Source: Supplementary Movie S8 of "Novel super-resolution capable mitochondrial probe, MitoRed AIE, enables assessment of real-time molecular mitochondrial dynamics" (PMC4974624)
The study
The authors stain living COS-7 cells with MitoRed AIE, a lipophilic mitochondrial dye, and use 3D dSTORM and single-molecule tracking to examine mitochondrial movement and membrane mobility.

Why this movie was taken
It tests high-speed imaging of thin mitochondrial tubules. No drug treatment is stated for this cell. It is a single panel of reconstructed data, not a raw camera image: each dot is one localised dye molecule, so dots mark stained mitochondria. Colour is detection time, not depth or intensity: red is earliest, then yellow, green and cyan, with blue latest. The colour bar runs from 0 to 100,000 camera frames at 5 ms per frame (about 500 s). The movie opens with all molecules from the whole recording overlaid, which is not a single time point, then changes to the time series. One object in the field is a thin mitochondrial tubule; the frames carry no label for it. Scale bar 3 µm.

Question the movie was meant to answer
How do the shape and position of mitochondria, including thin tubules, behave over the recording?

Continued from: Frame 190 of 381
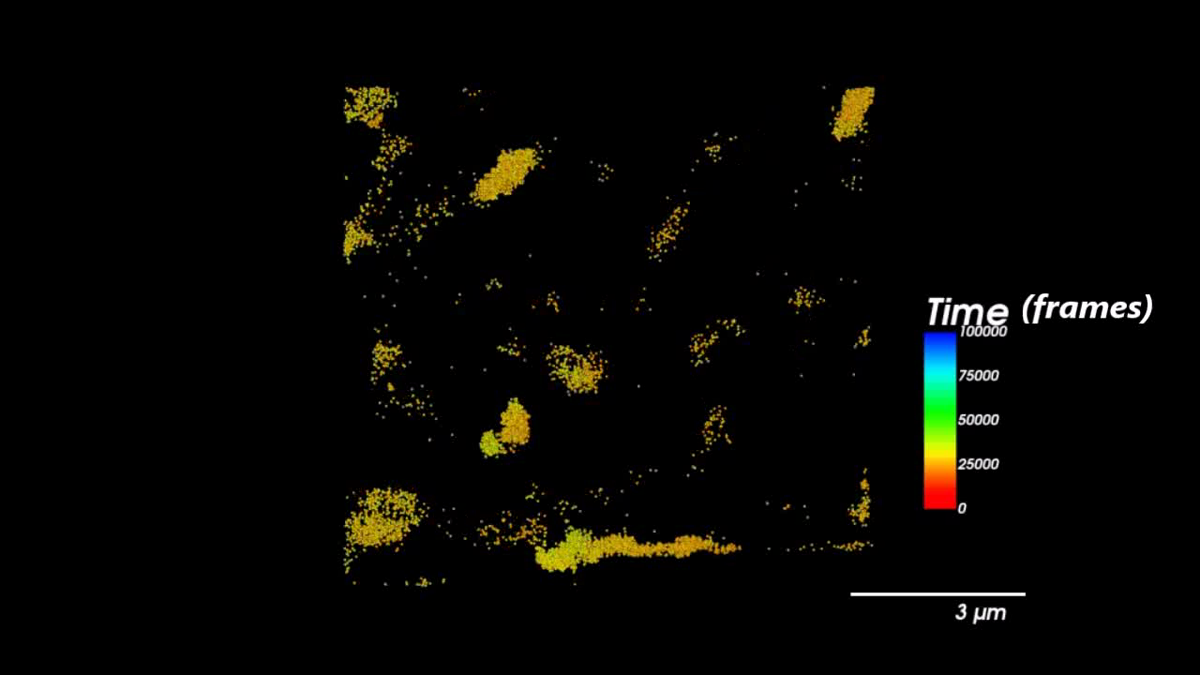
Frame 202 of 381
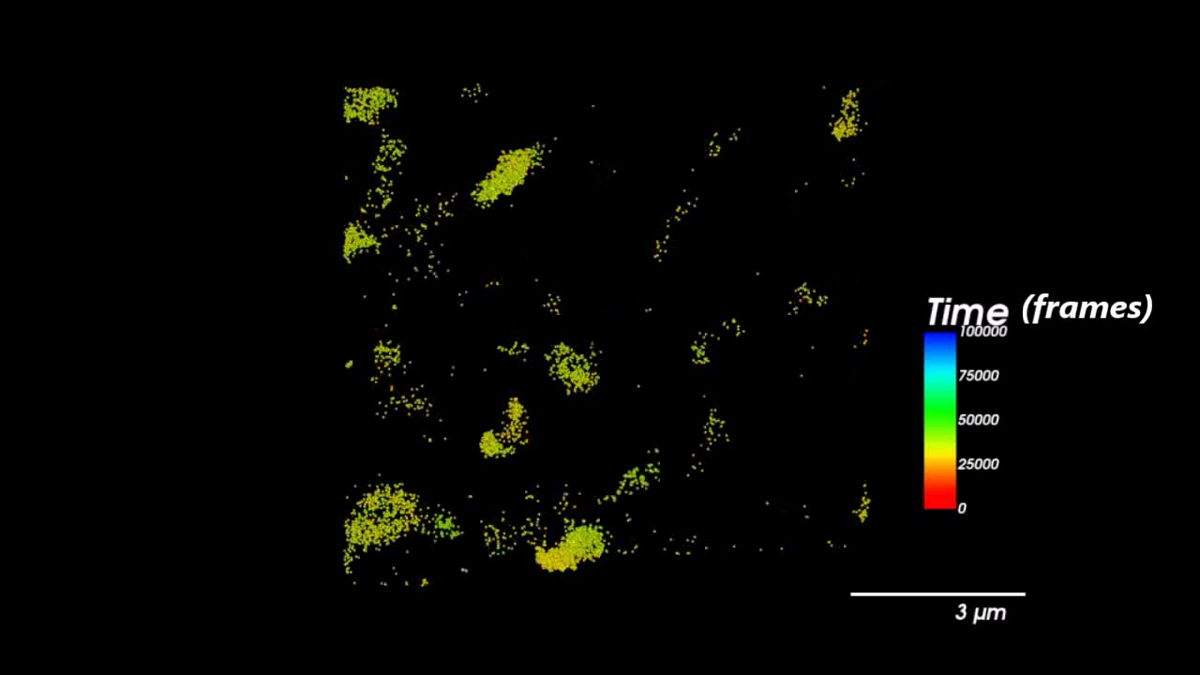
The mitochondrion on the lower track has backed off its turning point and is now lingering. Fresh MitoRed AIE detections gather in a rounded body about 0.6 µm across, a further 0.1-0.2 µm back along its path, while the forward tip keeps older ones. This strengthens the case for a small reversal, far slower than the earlier run and perhaps reflecting opposing motors or tethering. The old track expires almost entirely, rear first, leaving only sparse molecules: further evidence for a short organelle that slid past, not a lasting tubule.

Just above it, a new streak about 1.2 µm long fills from a few scattered molecules late in the interval, densest at its upper end, as the rounded body stops gaining detections. The same organelle may have set off again along a second path, although the two are not joined. A small cluster also appears beside the lower-left body, where the early curved band had been lost. Both could instead be separate mitochondria arriving, focus changes or dye bursts.

Much of the crescent and upper-right body expire unrefreshed, as expected if their occupants left. The crescent's neighbour persists, so one organelle may have moved there. The compact body and the upper-left rod's lower part refresh in place, so both persist.

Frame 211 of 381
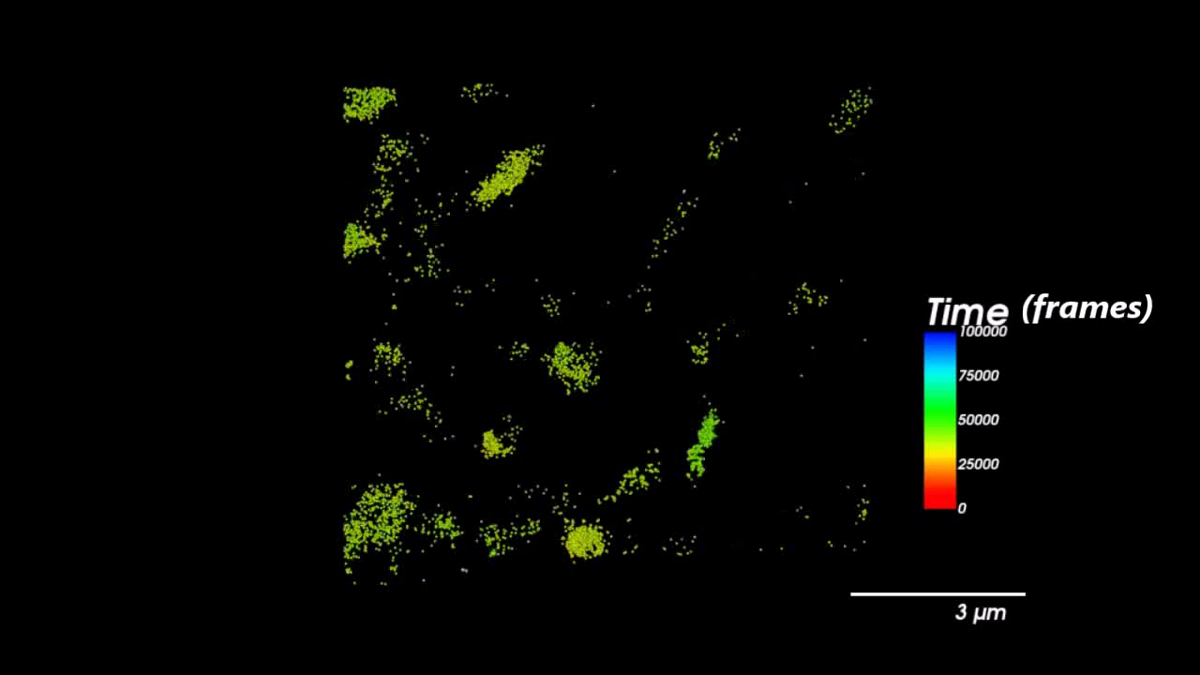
A new mitochondrial rod, about 1.2 µm long and 0.3 µm wide, is now detected right of centre, just beyond the streak noted earlier. Its lower end fills first and its upper end next, with MitoRed AIE detections (roughly 200-230 s) clearly later than most others. A short organelle sliding upward, perhaps on a microtubule, would do this. The streak stopped filling just before the rod began, and the lower-track body just before that, so one mitochondrion may have passed through all three sites. A gap of about 0.7 µm between streak and rod leaves this unproven, and sparse molecules already marked the rod's path, so entry into focus or a dye burst along an existing rod is also possible.

The mitochondrion on the lower track leaves only its rounded body as the older forward tip expires. That body gains no later detections while the lower-left body refreshes, so after a pause of roughly 20-30 s its occupant has probably left or gone out of focus. The crescent's upper arm also expires, and its lower-left neighbour shrinks with little refreshing, which weakens the idea that an organelle settled there.

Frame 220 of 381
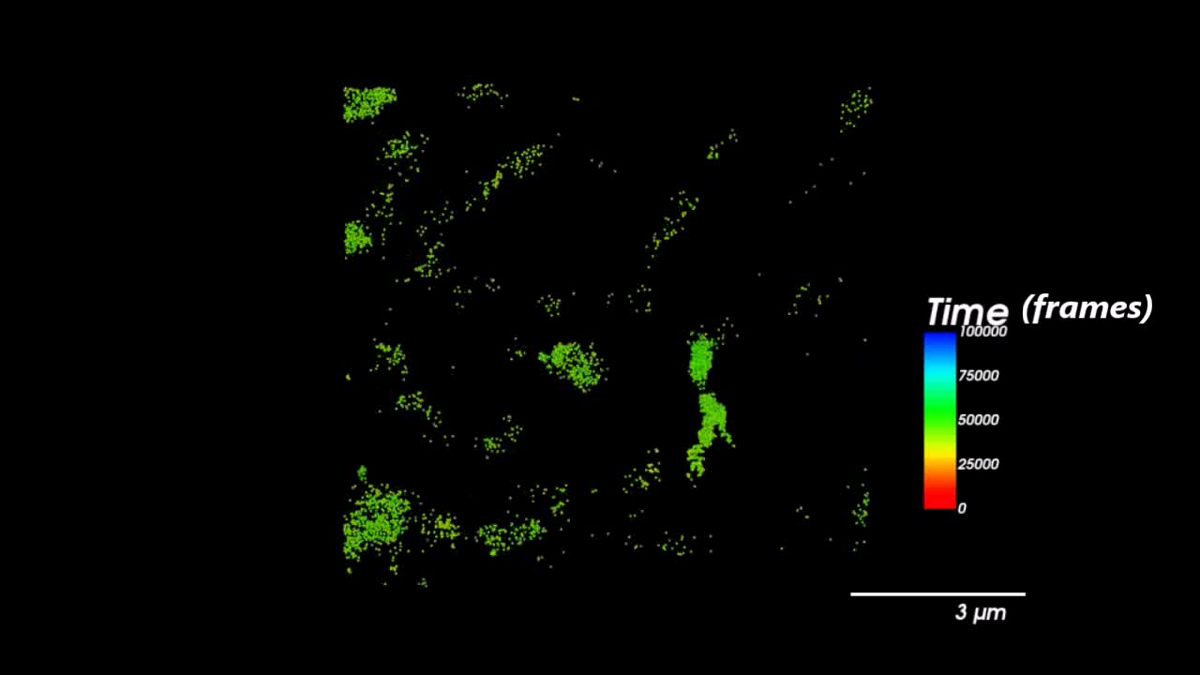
The mitochondrion right of centre appears to be moving upward in steps. It first broadens and sends a short side branch off its upper end, then a separate dense body, about 0.9 by 0.4 µm, appears abruptly just above it with clearly later MitoRed AIE detections (roughly 230-250 s). The lower rod gains few such detections. A short organelle that paused, wobbled and then jumped about 1 µm, as motor transport might produce, fits best. The narrow gap could suggest fission, but an unrefreshed rod is more likely an old position than a daughter. Sparse molecules already marked the upper site, so focus entry or a dye burst remains possible.

The rounded body on the lower track expires unrefreshed, so its occupant had probably left or gone out of focus. The upper-left rod's lower part, refreshed until about 185 s but not since, now thins to a sparse line too, so its occupant has probably moved off or left focus. The compact and lower-left bodies keep refreshing in place; the compact one shows a small new leftward tip, perhaps a brief protrusion.

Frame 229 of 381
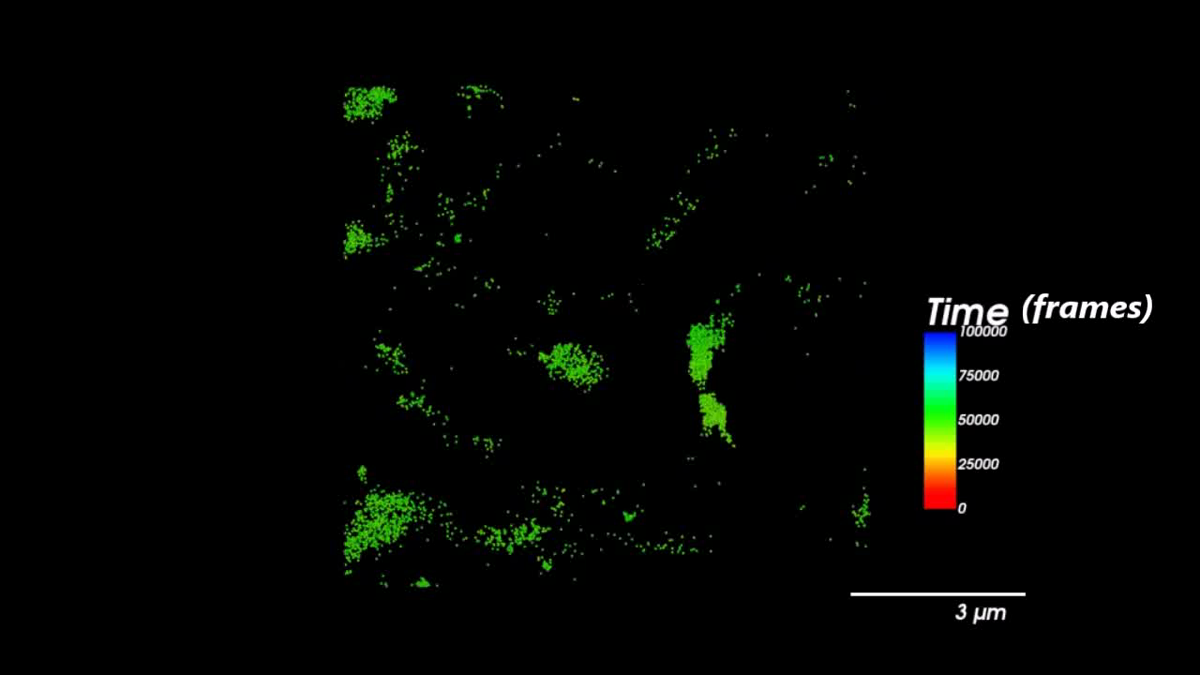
The mitochondrion right of centre has moved on only slightly since its apparent jump. Its upper body gains about 0.2 µm at the top and a short arm toward the right, mostly early in the interval, then hardly changes. MitoRed AIE detections are latest at this upper end, while the lower rod loses its tail, the part filled first, without visible refreshing. This strengthens the case that the lower rod is an old position rather than a fission daughter. The arm could be a tip being pulled onto another microtubule, or sideways wobble as the organelle slows.

The streak above the lower track, the small cluster beside the lower-left body and the remaining upper-left rod expire, consistent with brief occupancy or dye bursts. By contrast, the compact and lower-left bodies refresh, the latter filling slightly toward its upper right. A sparse row along the lower edge also refreshes, so some dim or out-of-focus membrane may persist there. Three tiny tight clusters are probably dye bursts, though small organelles are possible.

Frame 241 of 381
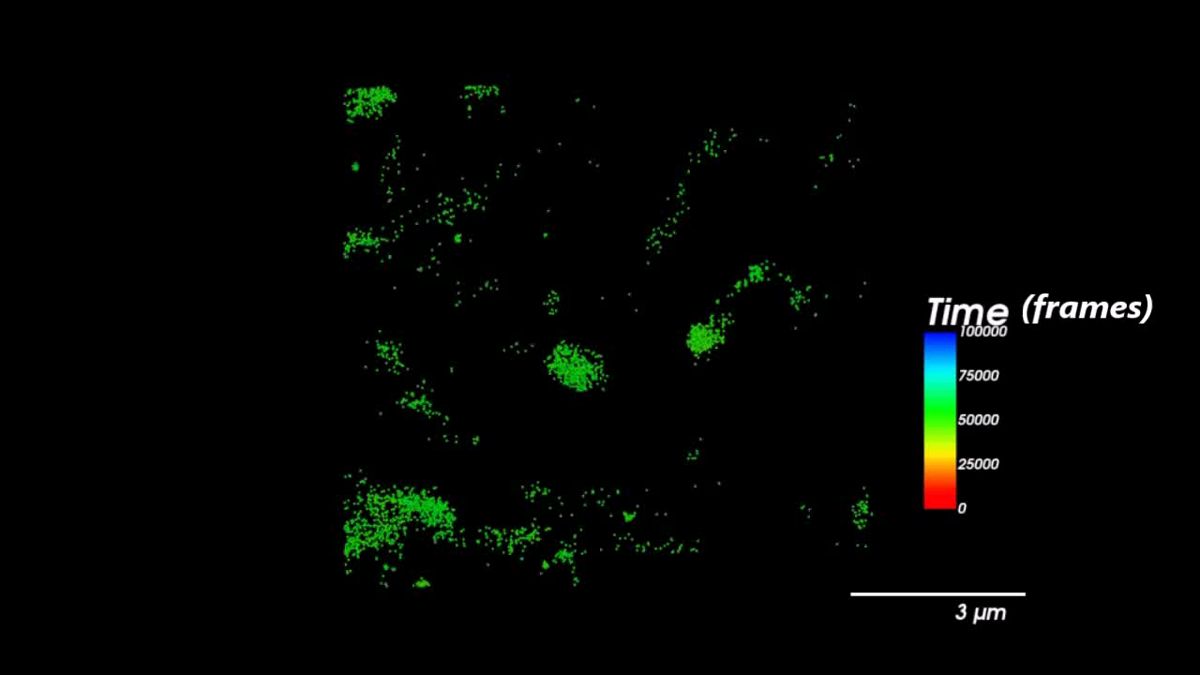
The large lower-left mitochondrion is extending a dense shoulder toward the compact body. Late MitoRed AIE detections appear sparsely at its upper-right flank, then quickly pack a lobe about 0.6 µm long while the older core thins. This is probably the start of the later flank in the pooled map. The lobe's attachment favours a bulge or partial shift, perhaps pulled by motors, although a neighbour sliding alongside or membrane tilting into focus could look similar. The compact body refreshes in place, so whole-field drift is unlikely.

Right of centre, the lower rod expires completely and the upper body shrinks from below with little visible refreshing, again suggesting old positions rather than fission daughters. A sparse arc about 1.5 µm long fills from the upper arm outward and curves downward. The organelle may have moved on along a curved track, but scattered molecules already lay there, so a dim thin tubule remains possible.

The compact body's leftward tip expires, supporting a brief protrusion.

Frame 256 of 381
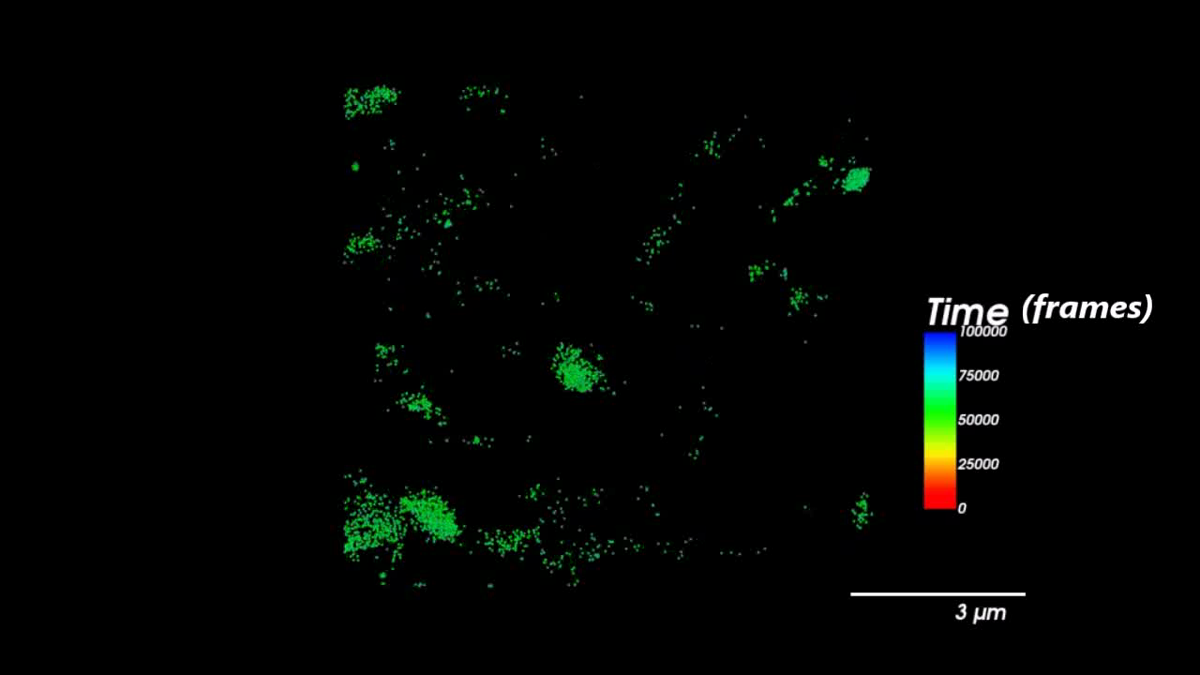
A small mitochondrion, or the tip of one, has probably reached the field edge at upper right. A loose cluster gathers there first, a streak about 0.9 µm long then fills mainly upward toward it, and a dense body about 0.5 µm across appears abruptly nearby and brightens little afterwards. Its MitoRed AIE detections are among the latest (roughly 315-335 s). This could be motor-driven arrival after a thin leading tip, but separate organelles, focus entry or a dye burst also fit.

Right of centre, the upper body expires unrefreshed, supporting departure. The arc loses its inner stretch and then most of its apex, while its outer end persists. The arc stopped filling shortly before the new streak began, so one mitochondrion may have continued along this route, but a gap of almost 1 µm leaves any link unproven.

The lower-left lobe packs about 0.1 µm farther outward and a sparse gap now divides it from the refreshing core. That weakens my bulge reading: a neighbour or fission is possible, though neither is resolved. The compact body refreshes in place, and sparse molecules extend along the lower edge, perhaps marking dim membrane.

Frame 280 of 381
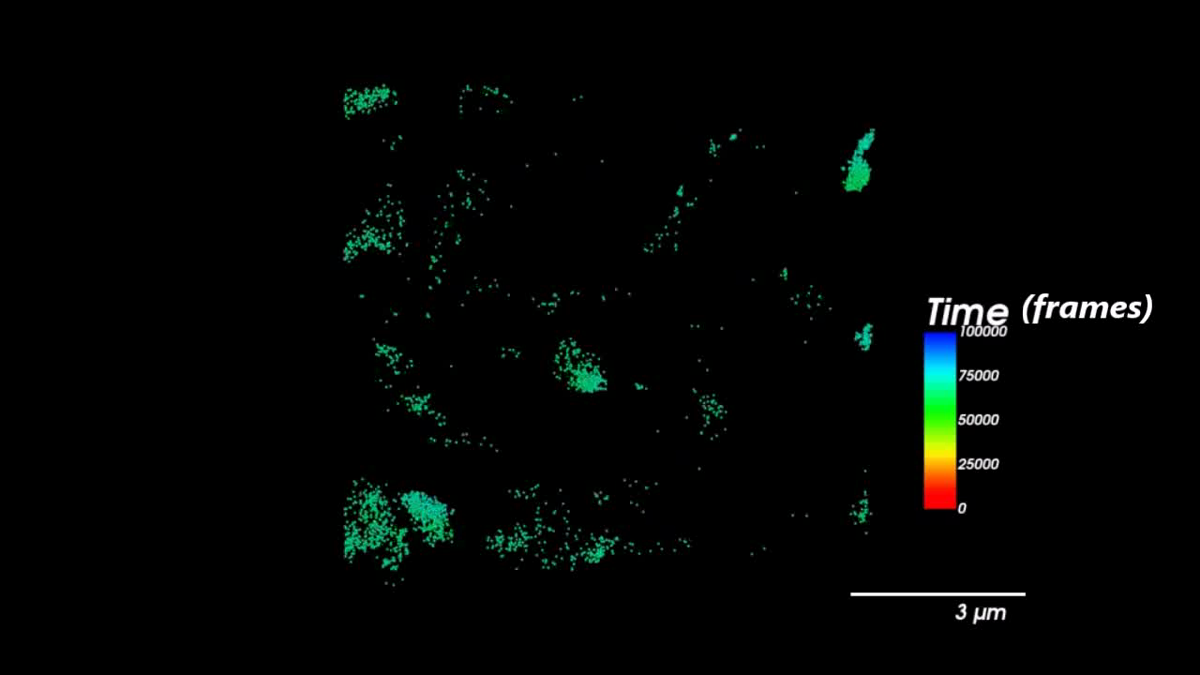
The mitochondrion at the upper-right edge is extending or sliding upward. From the dense body, a narrow projection emerges midway through the interval and reaches about 0.5-0.6 µm by its end. Its MitoRed AIE detections are later (roughly 340-365 s) than those in the older base, so a motor may be pulling out a tubule or moving the whole organelle. The streak that seemed to lead there expires unrefreshed, as expected of brief occupancy. A separate cluster appears in the second half, almost 3 µm below, perhaps another arrival or a dye burst.

The lower-left lobe refreshes first at its upper end, then more widely, while its outer end draws back about 0.1-0.2 µm. It is therefore a lasting occupant that is edging backward, still separated by a sparse gap from the core; fission remains unproven. The compact body's upper part thins as its lower-right end stays dense, so "refreshing in place" needs qualifying: it may be shifting slightly or tilting. Refreshing molecules along the lower edge gather into a modest cluster, supporting persistent dim membrane.

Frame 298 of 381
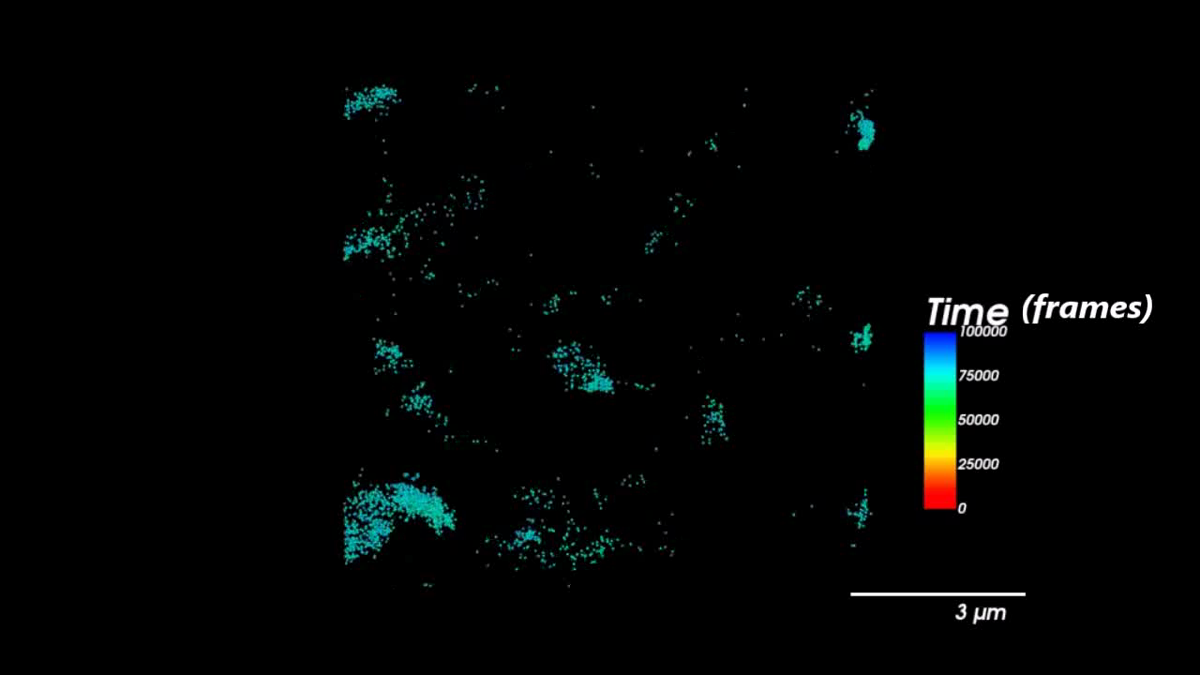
The mitochondrion at the upper-right edge has probably moved upward as a whole. Its older base expires, mostly in the second half of the interval, while the former projection refreshes and becomes a body about 0.6 µm long. A tubule drawn from an anchored body should leave a refreshing base, so this favours a short motor-driven slide of roughly 0.6 µm, although the base could have left focus. The cluster below it gains few new detections, consistent with a brief visit or dye burst.

The lower-left lobe packs inward early, closing the gap at its upper end, and the core then refreshes with later MitoRed AIE detections (roughly 370–400 s) as its lower-right part disappears. The resulting arch weakens my fission suggestion and fits one bending mitochondrion, though overlapping neighbours or fusion are not excluded.

The compact body's upper part refills while its dense end shifts about 0.2 µm to the lower right, so it is adjusting locally rather than leaving. Along the lower edge, a small late cluster forms within already sparse membrane.

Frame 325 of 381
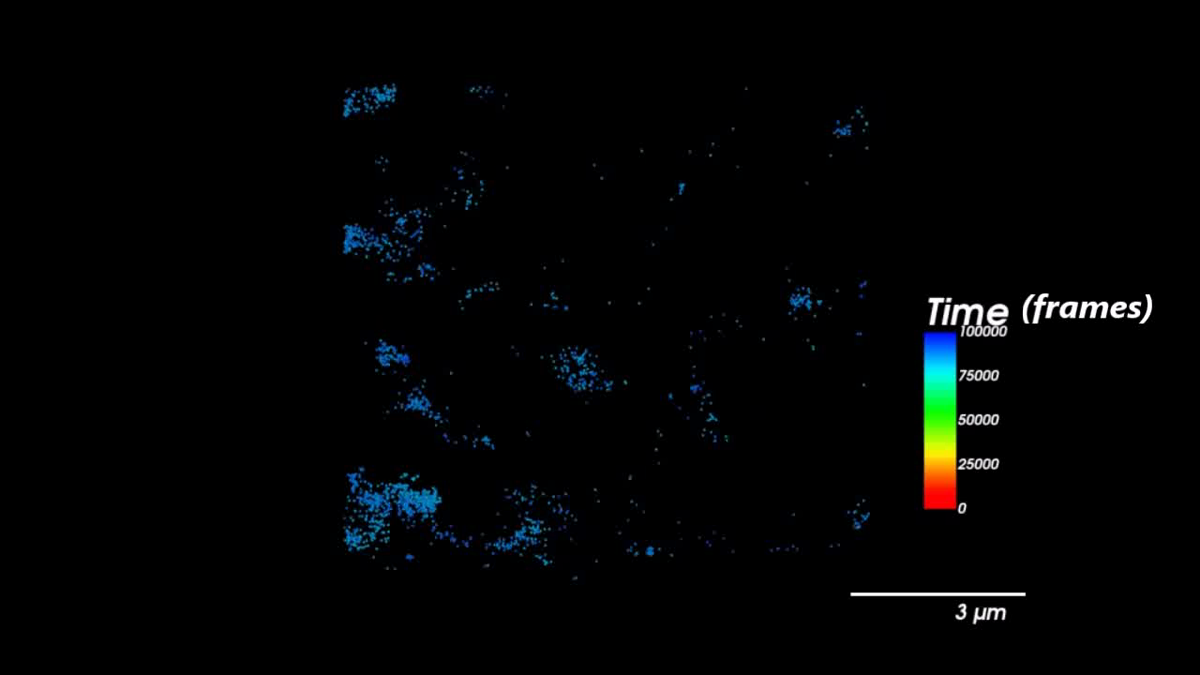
The large lower-left mitochondrion is drawing its lobe back toward the core. The lobe's outer end disappears early and quickly, by about 0.4 µm, while MitoRed AIE detections refresh across the junction, and the lower core thins as a small upper-left extension appears. The arch becomes a flatter bar, which fits one organelle bending and rearranging, though overlapping neighbours remain possible.

Late in the interval, a sparse row of the newest detections (roughly 465-480 s) appears between this body and the refreshing lower-edge cluster, with further scattered ones toward the right. It retraces the curved band that joined them at the start, so a thin tubule probably persists along this route or forms there again, although gaps leave its continuity unproven.

The compact body refreshes more sparsely while its dense lower-right end gradually expires, so the shift I described was a brief excursion or dye burst. The upper-right body mostly vanishes late; a small newer cluster about 0.3 µm to its left could mark movement or a separate organelle. Another cluster, right of centre, forms early and then persists. Detections are thinning across the field, so disappearance alone is weak evidence of departure here.

